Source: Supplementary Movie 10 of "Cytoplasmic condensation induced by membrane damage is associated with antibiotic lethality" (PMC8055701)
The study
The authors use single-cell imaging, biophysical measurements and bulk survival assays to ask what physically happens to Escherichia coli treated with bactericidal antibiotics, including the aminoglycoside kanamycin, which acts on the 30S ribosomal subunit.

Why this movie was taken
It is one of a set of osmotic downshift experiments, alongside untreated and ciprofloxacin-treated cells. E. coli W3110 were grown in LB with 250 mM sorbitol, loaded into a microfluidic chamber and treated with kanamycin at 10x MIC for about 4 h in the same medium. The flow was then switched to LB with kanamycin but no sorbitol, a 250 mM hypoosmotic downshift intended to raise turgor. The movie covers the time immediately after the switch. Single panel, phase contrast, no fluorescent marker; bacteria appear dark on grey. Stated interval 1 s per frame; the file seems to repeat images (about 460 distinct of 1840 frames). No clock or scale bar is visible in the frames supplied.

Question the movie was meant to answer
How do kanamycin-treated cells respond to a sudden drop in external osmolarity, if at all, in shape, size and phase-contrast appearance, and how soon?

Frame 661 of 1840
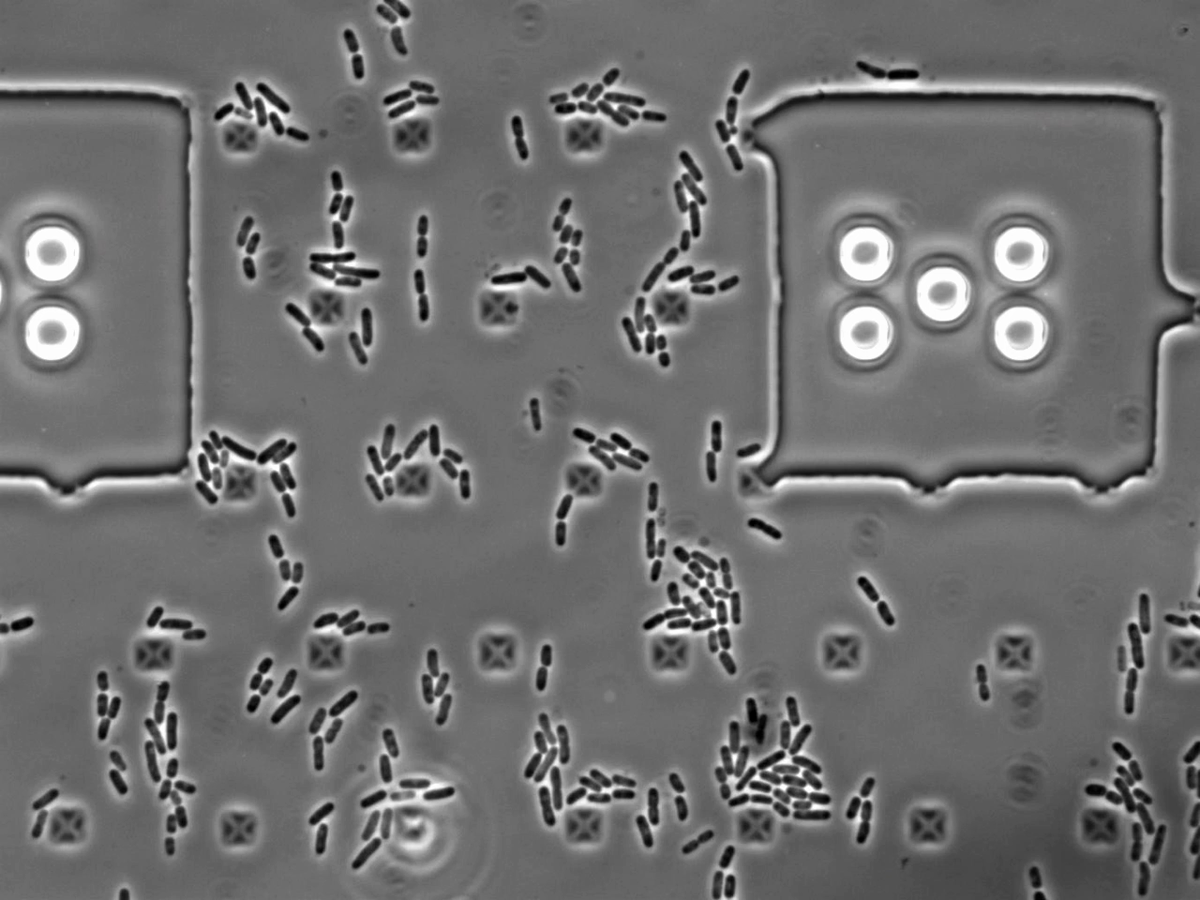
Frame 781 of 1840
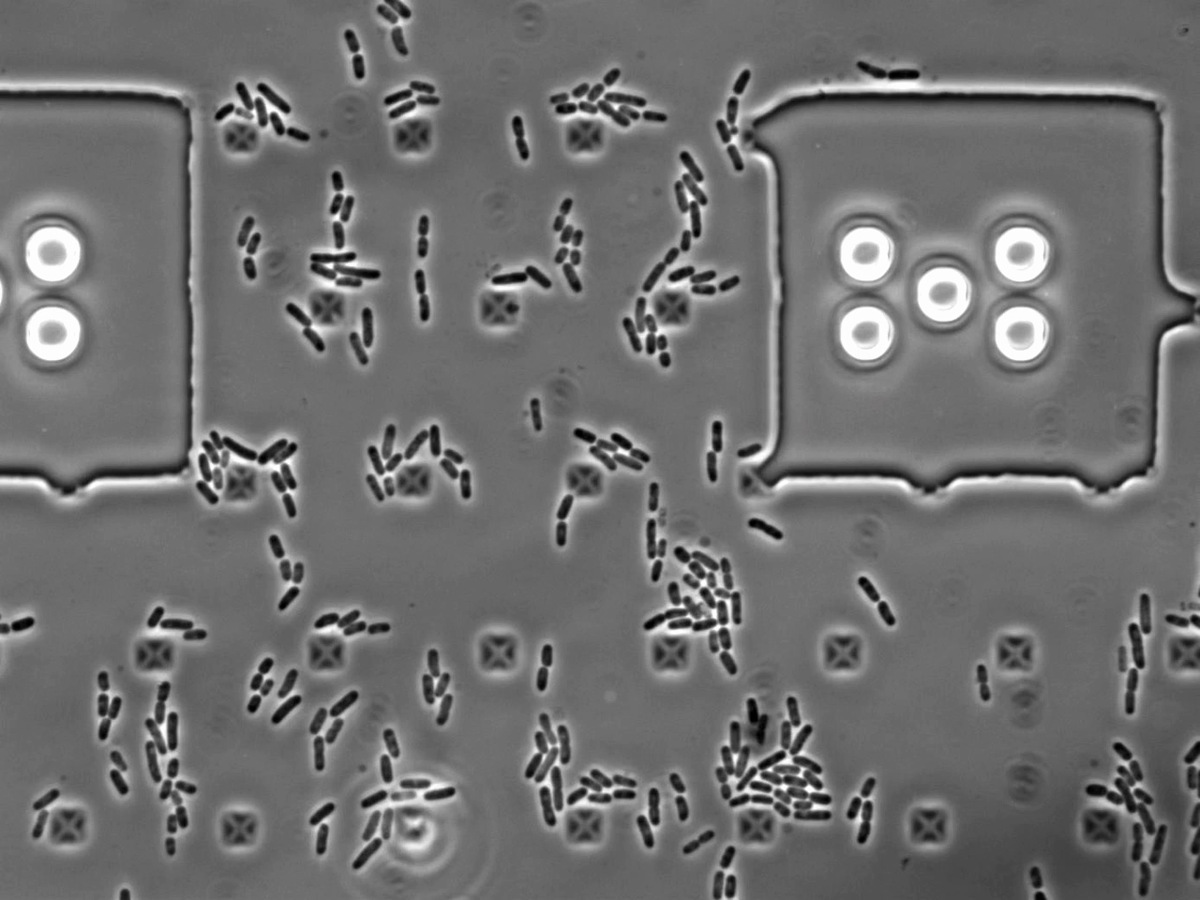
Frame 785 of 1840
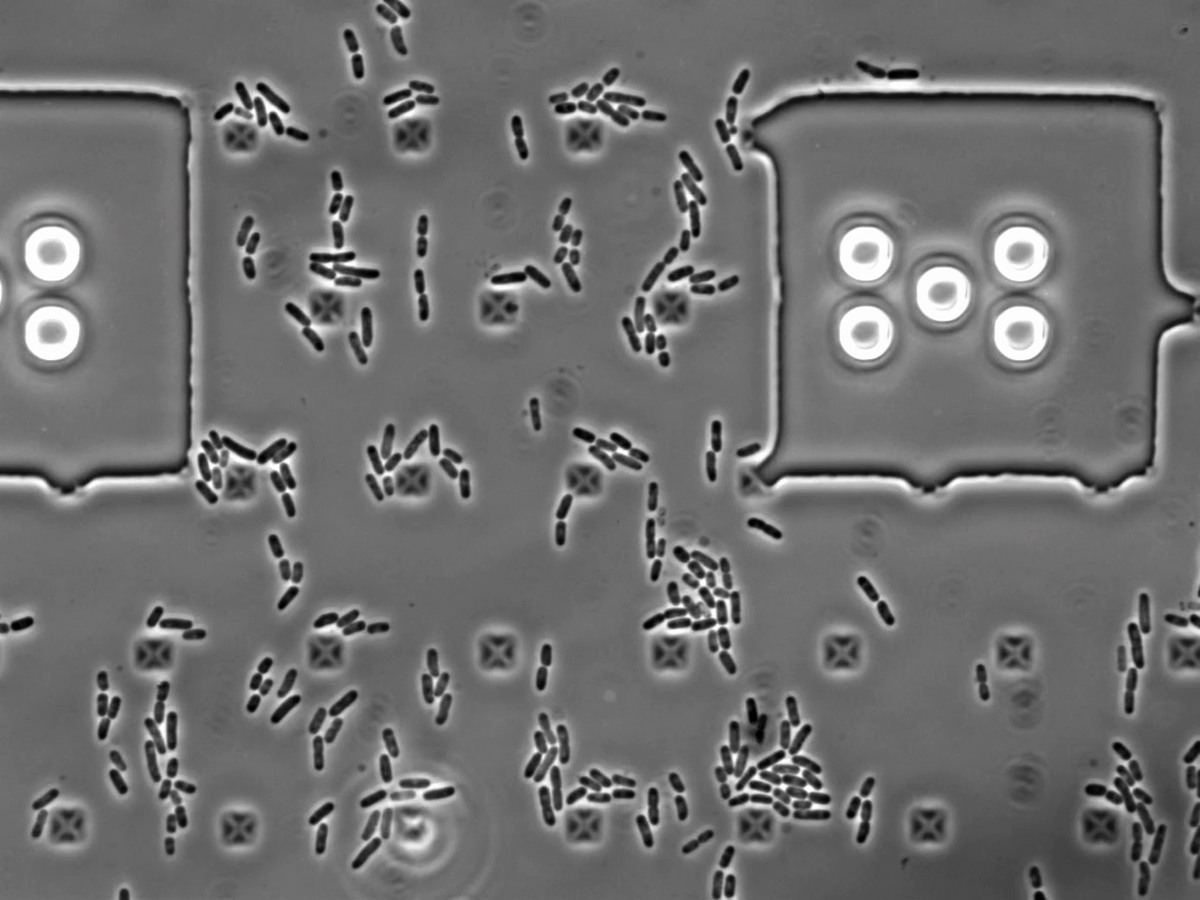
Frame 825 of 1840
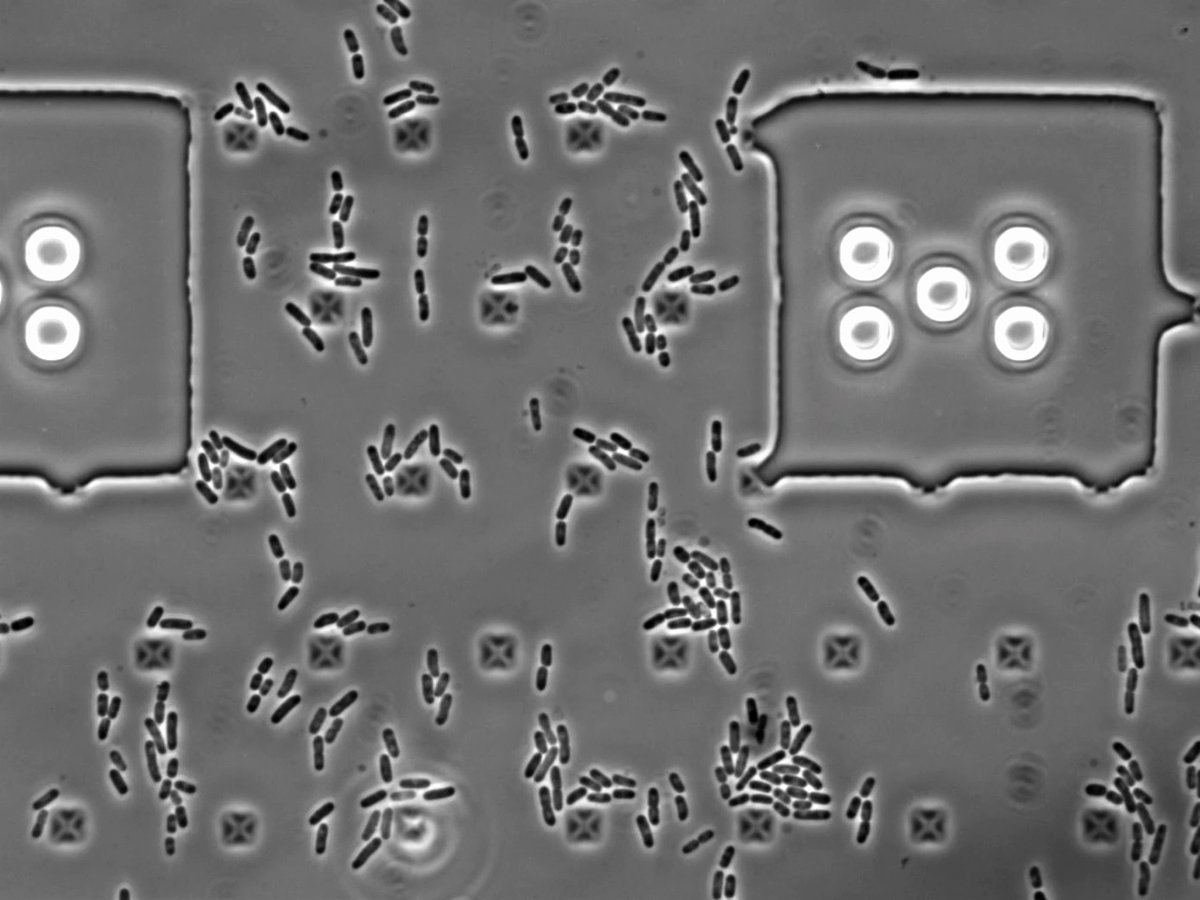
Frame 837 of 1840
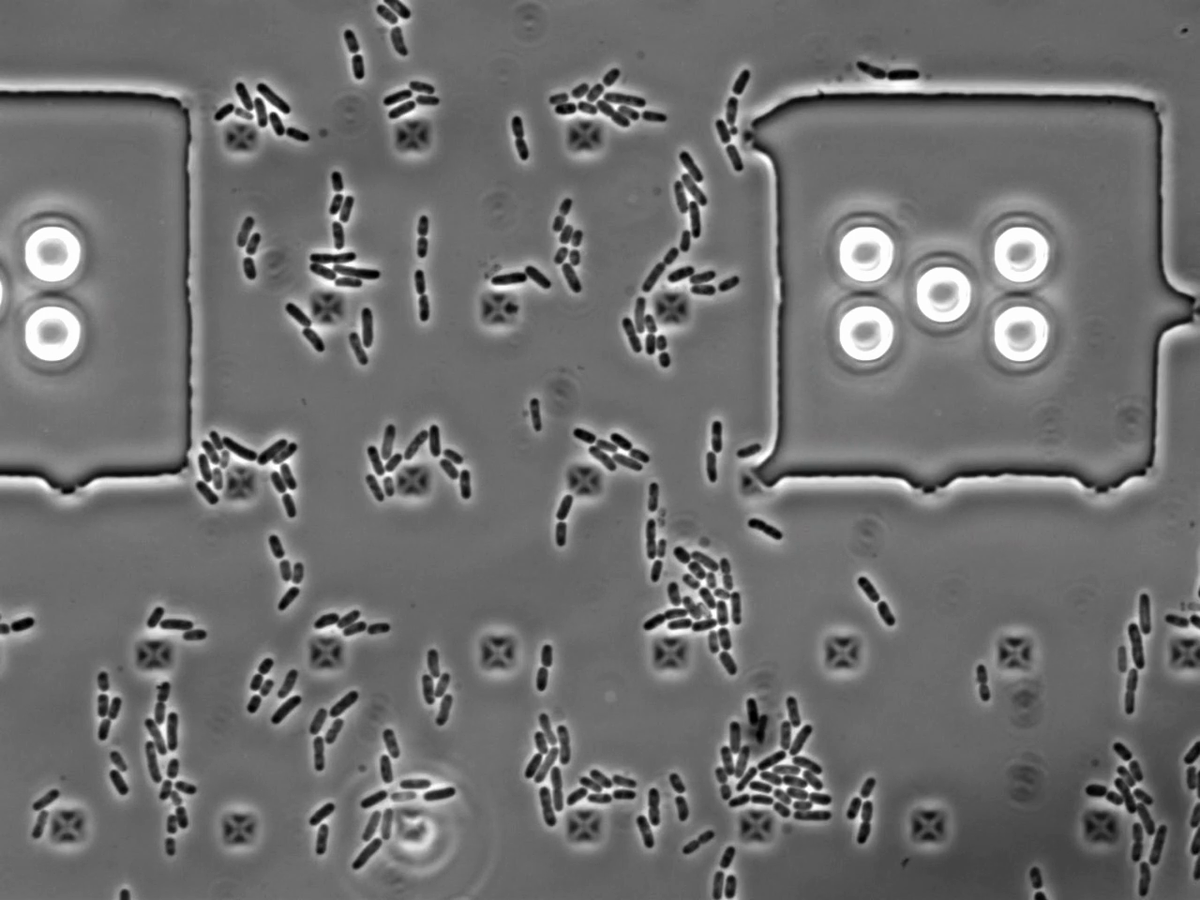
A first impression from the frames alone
Two touching cells lose phase darkness together in a step, while the upper cell of the same file and most other cells change little. The frames show both cells losing roughly a tenth of their darkness in one short window without swelling, bulging or bursting. Most of the field fades gradually and unevenly. Two touching cells changing in the same window suggests that permeabilisation may be correlated between sisters, or passed locally between neighbours next to an already pale rod. Shared inherited damage, such as mistranslated membrane proteins partitioned at division, and local release of material are both guesses. One pair could also coincide by chance.

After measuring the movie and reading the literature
Two joined halves of a cell fade together
In a movie of kanamycin-treated bacteria whose sorbitol is being washed out, two end-to-end cells that still look joined at a dark waist begin to lose contrast within a few images of each other and then shorten, while the cell beyond a bright gap does not follow; whether the two are one dividing cell or separate sisters is untested.

What the movie cannot show comes first: whether the septum is closed, whether a dye enters, and who is whose sister. Those tests need other data, so the cause stays open.

The event itself is real. Two end-to-end cells at the right of the field lose about a tenth of their starting darkness between frames 781 and 825, while the cell above and the population median stay level. Stage and focus jumps flank the window, but the images between are steady. The pair later shortens more than the upper cell, though a fading cell also measures shorter.

Fitted onsets agree within one or two distinct images. Looser measures agree less well: half-fall comes somewhat earlier in the lower cell, and steepest times differ by seven images. The upper member pales least beside the waist. The two are joined by a waist nearly as dark as the cells, and the non-responding upper cell lies beyond a bright gap. One late-dividing cell, or barely parted sisters, is the simplest reading, at about even odds.

Is it more than luck? Two of 55 end-to-end pairs share a sharp step, against about 0.01 expected, and none of 110 side-by-side pairs does. Both have dark waists, but they are only 2 of 21 such pairs. The test was made after seeing the pair, has 5-10 stepping cells, and keeps only one pair at the strictest threshold. The second pair follows a focus jump. Far-half correlation survives in both pairs, so halo spill is unlikely to be the whole cause, but over all end-to-end pairs waist darkness did not predict correlation. Shared inherited damage remains a serious rival; passing of damage between side-by-side neighbours is disfavoured.

Other movies do not help. The ciprofloxacin and untreated shock movies gave no usable control. In the long kanamycin movie, without shock, one of five measurable pairs faded within a frame and four did not, including one that looks joined. Pairs in general therefore need not fail together.

The paper already reports, citing this movie, that kanamycin-treated cells lyse after the shock, and Fig. 7c shows an example. The nearest opened paper, on LL-37, found abrupt permeabilisation with shortening, earlier in septating cells. What is left as new is the timing in two joined-looking pairs of one movie: a well-resolved, modest example of a known kind of event.

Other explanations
Sealed sisters sharing inherited damage, about 25%: end-to-end neighbours are more alike than distant pairs overall (0.29 against 0.03), and even bright-gap pairs exceed distant ones in far halves (p=3e-7); but oversegmented cells inflate this class, and 4 of 5 Movie 1 pairs were not close in time. Coincidence, about 12%: disfavoured by permutation, but this is 2 pairs and a post-hoc test. Local release from a neighbour, about 5%: side-by-side touching pairs correlate weakly (0.09; far halves 0.085, slightly above distant pairs, p=9e-6, so some local or optical coupling exists) and share 0 steps in 110 pairs; the pale rod was already pale at frame 1. Focus, illumination or halo artefact, about 5%: the fall lies between the jumps, reaches both far ends, spares the cell above and persists. Local arrival of medium, about 3%: the two cells above (161, 143) stay level, but arrival was not dated; pillar contrast rises about 5% between 661 and 800, which could be arriving medium or focus.

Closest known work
Nearest opened: PMC5509375 (opened by passages; LL-37 on E. coli): abrupt permeabilisation with shortening, and septating cells permeabilise their outer membrane earlier. Same: sudden loss with shrinkage, and importance of septating cells. Differs: peptide not aminoglycoside, no osmotic shift, and timing in the two halves not stated in passages read. PMC8055701 (source, opened by passages): lysis of kanamycin-treated cells after the same shock, at population level. PMC3527273 (opened by passages): streptomycin stress response clusters by sub-lineage; reporter and growth, not lysis timing. PMC8372035 (not opened): beta-lactam lysis in single cells. Left as new: timing of paling in the two halves of 2 joined-looking pairs in one kanamycin movie. Only three searches were run, so absence from print is not claimed.

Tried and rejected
PDMS-fiducial focus regression put a fall near frame 740 into most cells, taken as artificial, and was dropped; it also moved this pair's fall earlier. Isolated-cell area used four objects, some not cells. Optical-flow strain returned nothing. Hence no population swelling measurement and no date for medium arrival. Movie 9 step search: two-sided excursions up to about 2. Movie 8: falling median with growth and motion, largest fall -0.244, bigger than in the target pair. Neither can serve as a negative control. Movie 1: crude darkest-spot tracker; frame gaps A 10, B 1, G 38, C 68 (one value at the search floor), D 115; E, F and H not measurable in both cells. In Movie 10 some of the largest raw step scores (263, 276, 213, 258) had equally large rises and are tracking or focus noise; 258 nevertheless passed the automatic stepper filter in a check.

